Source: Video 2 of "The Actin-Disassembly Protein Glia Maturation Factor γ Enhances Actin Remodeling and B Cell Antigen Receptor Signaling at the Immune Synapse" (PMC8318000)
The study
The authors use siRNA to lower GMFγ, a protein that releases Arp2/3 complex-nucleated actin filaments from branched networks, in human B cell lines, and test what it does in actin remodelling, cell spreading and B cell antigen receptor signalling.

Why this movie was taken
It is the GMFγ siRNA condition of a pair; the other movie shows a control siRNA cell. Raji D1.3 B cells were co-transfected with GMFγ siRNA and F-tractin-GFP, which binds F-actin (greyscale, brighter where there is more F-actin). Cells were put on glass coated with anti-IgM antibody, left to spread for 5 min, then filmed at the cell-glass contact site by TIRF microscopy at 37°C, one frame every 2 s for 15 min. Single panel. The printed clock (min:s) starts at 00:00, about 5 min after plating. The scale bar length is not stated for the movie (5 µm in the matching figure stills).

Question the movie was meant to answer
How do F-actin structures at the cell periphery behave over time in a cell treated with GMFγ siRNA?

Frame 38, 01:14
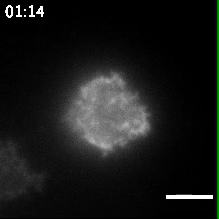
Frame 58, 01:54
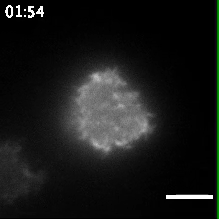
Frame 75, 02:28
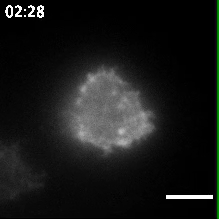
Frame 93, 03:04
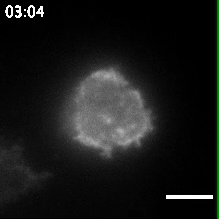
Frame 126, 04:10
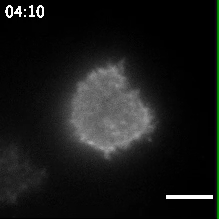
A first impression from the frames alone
An interior F-actin hotspot seems to fire at nearly the same place for over 13 minutes. Seen in frames: foci appear within roughly 0.5 to 1 µm of one glass-fixed spot at about 01:14, 01:42 to 02:08, 07:42 to 07:58, 10:16 to 11:34 and 14:30 to 14:34, with quiet gaps between, although the edge spreads and then contracts around it. The notes treat these as separate short-lived foci. Inference: a lasting structure may restart Arp2/3 nucleation there, such as a clathrin plaque, a stable IgM cluster, a docked centrosome or lysosome group, or a persistent membrane fold. Known from other work: centrosomes can nucleate Arp2/3-dependent actin, and B cells bring the centrosome to the synapse. With many foci in a small contact, some overlap is expected by chance.

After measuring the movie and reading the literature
Repeated actin spots, but no proven special site
In one B cell, short-lived actin spots lit up in four to five separate episodes within about half a micrometre of one place, but the cell makes so many spots that chance can give a similar number somewhere, so a special long-lived site is not shown.

What cannot be shown comes first. No marker identifies a structure under these foci, only one GMFγ-siRNA cell and one control cell exist, and the test for a special site gives a null to borderline answer.

B cells spreading on antigen-coated glass make a ring of actin at the edge and small actin spots inside it that come and go. The first reader noticed spots returning to one place over 13 minutes and proposed a lasting structure there.

The spots are real. At the frames named they lie within about half a micrometre of one pixel, 2-2.7 µm inside the edge, at 6-15 times the interior noise. Over the movie the place lights in four to five separate episodes, including one at the start. Between them it falls to the level of the surrounding interior. No frames repeat and drift is small.

Is that remarkable? The contact makes 85 trackable interior foci, median life 20 s. Moved at random at the same times and distances from the edge, they usually give some place as many episodes as this site (P 0.95, 0.16 and 0.34 in three settings). Planted sites with eight or more firings are found 95-100% of the time, with six less reliably, and power at four or five was not measured.

Some results lean the other way. With bright foci only, the best place in the cell is right beside this site, with six episodes (P 0.033), though this weakens to 0.075-0.225 with other borders or without the first three minutes. Total time lit is borderline. Foci are also more clumped than random, a tendency that shrinks when broad regional density is matched. I therefore give a true point site about 20%, not zero.

Two of five tracked episodes wander, one by about 1 µm, and a second focus sits alongside at frames 42-85. All five begin inside the contact, so flow from the edge is unlikely. The control cell has no convincing hotspot by episode count, although its foci are clumped too.

The source paper analyses peripheral flow only; the Figure 4 kymograph line misses the site. Transient Arp2/3 foci in B cell synapses are already known (PMC6917489); inward-moving foci (PMC10715734) and T cell foci fixed by antigen dots (PMC4355629) are related. What would be new is same-site return, and that is unproven. Verdict: ordinary foci that overlap, most likely by chance and regional bias; the nucleator is untested.

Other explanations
(a) A lasting point structure re-nucleating actin (clathrin plaque, IgM cluster, membrane fold): about 20%. For: in-situ return after gaps of minutes, the threshold-12 result and occupancy. Against: not robust across thresholds, foci drift, nothing left between firings. (b) Docked centrosome or lysosomes: about 3%. PMC4802043 reports centrosomal Arp2/3 and F-actin fall on B cell activation; no marker here. (c) Lamellipodial actin flowing in from the notch: about 5%. Against: five of five tracked episodes begin 18-25 px inside the edge, and 85 interior tracks show no net inward drift (47% in, 48% out). (d) Fixed dirt, repeated frames or drift: under 2%. Signal vanishes in gaps, no repeated frames, shifts of about 3 px or less. Chance and regional bias were not separated from each other; both sit inside the best reading.

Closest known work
Nearest, opened in passages: PMC6917489: transient Arp2/3-generated actin foci throughout B cell synapses, also Ramos, with stochastic Arp2/3 activation proposed. Differs: plasma membrane sheets, most foci <5 s in primary cells, no same-site recurrence in passages read. Left as new: only the unproven same-site return. Also opened in passages: PMC10715734, inner foci of contracting mouse B cells come from lamellipodia and move inward, unlike these; PMC4355629, WASP foci made de novo at TCR microclusters, with antigen dots fixing where they form, a T cell precedent for a fixed site; PMC4802043, centrosomal Arp2/3 actin in B cells. Listings only: PMC9217951, actin at stalled clathrin sites; PMC10816697, branches regrown by the same Arp2/3 complex in vitro.

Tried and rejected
Dim structure between firings: none detected. Drift and repeated frames: rejected. Flow from the edge: not supported. Cell-centred coordinates: clumping similar to glass coordinates; one 3-px scan is stronger (p 0.000-0.003 at threshold 8, but 0.23-0.37 at threshold 10), not localised to this site. First scan test: failed its positive control because plants were not spaced in time; replaced in a check. Tracks of at least 20 frames (n=17): the densest 7-px place holds 7 (p 0.004), with 4 within 5-7 px of this site, so that cluster is elsewhere; tracks of at least 30 frames (n=8): p 0.58-0.91. Many thresholds, radii and borders were tried, so isolated small p values are weak.

